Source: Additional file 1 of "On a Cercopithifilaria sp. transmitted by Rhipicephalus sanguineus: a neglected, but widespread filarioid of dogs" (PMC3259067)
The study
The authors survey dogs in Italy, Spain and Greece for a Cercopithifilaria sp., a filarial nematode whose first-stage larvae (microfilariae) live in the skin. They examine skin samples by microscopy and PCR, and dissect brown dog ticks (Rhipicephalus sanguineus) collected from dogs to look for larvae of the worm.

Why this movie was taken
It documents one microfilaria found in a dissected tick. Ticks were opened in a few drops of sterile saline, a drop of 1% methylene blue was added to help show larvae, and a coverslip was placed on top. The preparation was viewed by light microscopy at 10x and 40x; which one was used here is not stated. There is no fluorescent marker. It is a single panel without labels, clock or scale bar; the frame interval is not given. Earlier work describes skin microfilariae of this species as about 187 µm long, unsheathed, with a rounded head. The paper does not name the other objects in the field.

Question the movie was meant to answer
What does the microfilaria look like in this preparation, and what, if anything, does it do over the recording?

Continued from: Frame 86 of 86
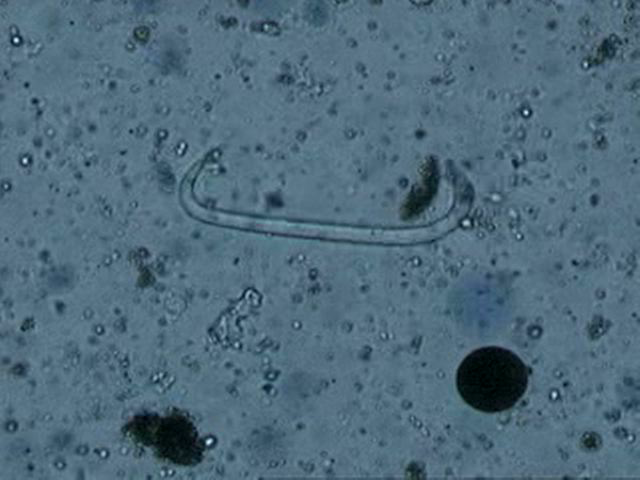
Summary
The larva moves by shortening longitudinal muscle on one side against a pressurised body and elastic cuticle, then letting the body straighten. The frame interval is unknown, so times are frame numbers. Distant debris rearranges unusually at several steps (52-53, 55-56, 61-62, 65-66, 71-72, 74-75, 78-79, 82-83), even at rest, so frames may be missing and apparent speeds in the second half are unsafe.

It begins in a shallow curve (frame 1), hooks its probable head (4), then bends both ends and the middle toward the same side into a nearly closed ring (7-12). It opens front and middle first, with the tail still hooked (14-16), briefly bends its front the opposite way (18-22), and relaxes (23-29). A long quiet phase follows, broken by small head flexions and one tail flexion, each returning it to the same nearly straight posture (29-74). It then coils again (75-78), uncoils (79-82), and is bending its front anew at the end (86).

The first bout left the body axis turned by roughly 20 degrees, but the larva nearly held its place afterwards. Bends were mostly made and released in place; a fast travelling wave remains possible.

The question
The movie answers this partly for appearance and clearly for behaviour. The larva is slender, smooth-edged and pale inside, with no obvious sheath. One end tapers finely over roughly the last fifth of the body; the other is only slightly attenuated and bluntly rounded (frames 1, 20, 74, 82), so it is probably the head. The described microfilaria likewise has a rounded head, even width and a conical, pointed tail (PMC3655055). Without a scale bar, 187 µm cannot be checked, but the body is about 26 times as long as wide; at that length it would be about 7 µm wide, within the described 6.1-9.4 µm broad-face width. Neither internal anatomy nor species can be established.

The larva is alive and actively motile: it coils and releases twice (7-16, 75-82), reverses its bend once (18-22), and rests between bouts (29-39, 45-52, 67-74). Large surrounding debris mostly stays put, excluding drift. It shows no sustained travel, and development cannot be judged.

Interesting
1. Both coils, and nearly all smaller bends, face the same side; only frames 18-22 show a clear opposite bend. This could mean one-sided muscle drive, or a constraint from the coverslip. The microfilaria is described as flattened dorso-ventrally, only 3-3.5 µm thick (PMC3655055), so the apparent broad face would put these bends sideways rather than dorso-ventral, unless the body is twisted or the edges are widened by optics. Confidence in the pattern is moderate, since this is one larva. Many larvae could be filmed in deeper chambers, with body sides identified.

2. Head and tail often act separately, and the tail stays hooked while the middle opens after both coils (14-16, 79). This suggests regional motor control, or a wave too fast to resolve. Live skin microfilariae were described as making slow caudal movements (PMC3655055), less than is seen here. Confidence is moderate for the pattern and low for the cause. High-speed imaging with curvature mapping along the body would separate them.

3. Activity comes in bouts separated by pauses in one repeated posture (29, 72). The pauses could be intrinsic quiescence, or a response to saline, dye or lamp heat. In the paper's second movie, thin threads that are probably microfilariae lie still throughout, and here a brief look could likewise mistake a resting larva for a dead one. Confidence is high that pauses occur, low about why. Longer timed recordings, with and without dye and at controlled temperature, would test this.

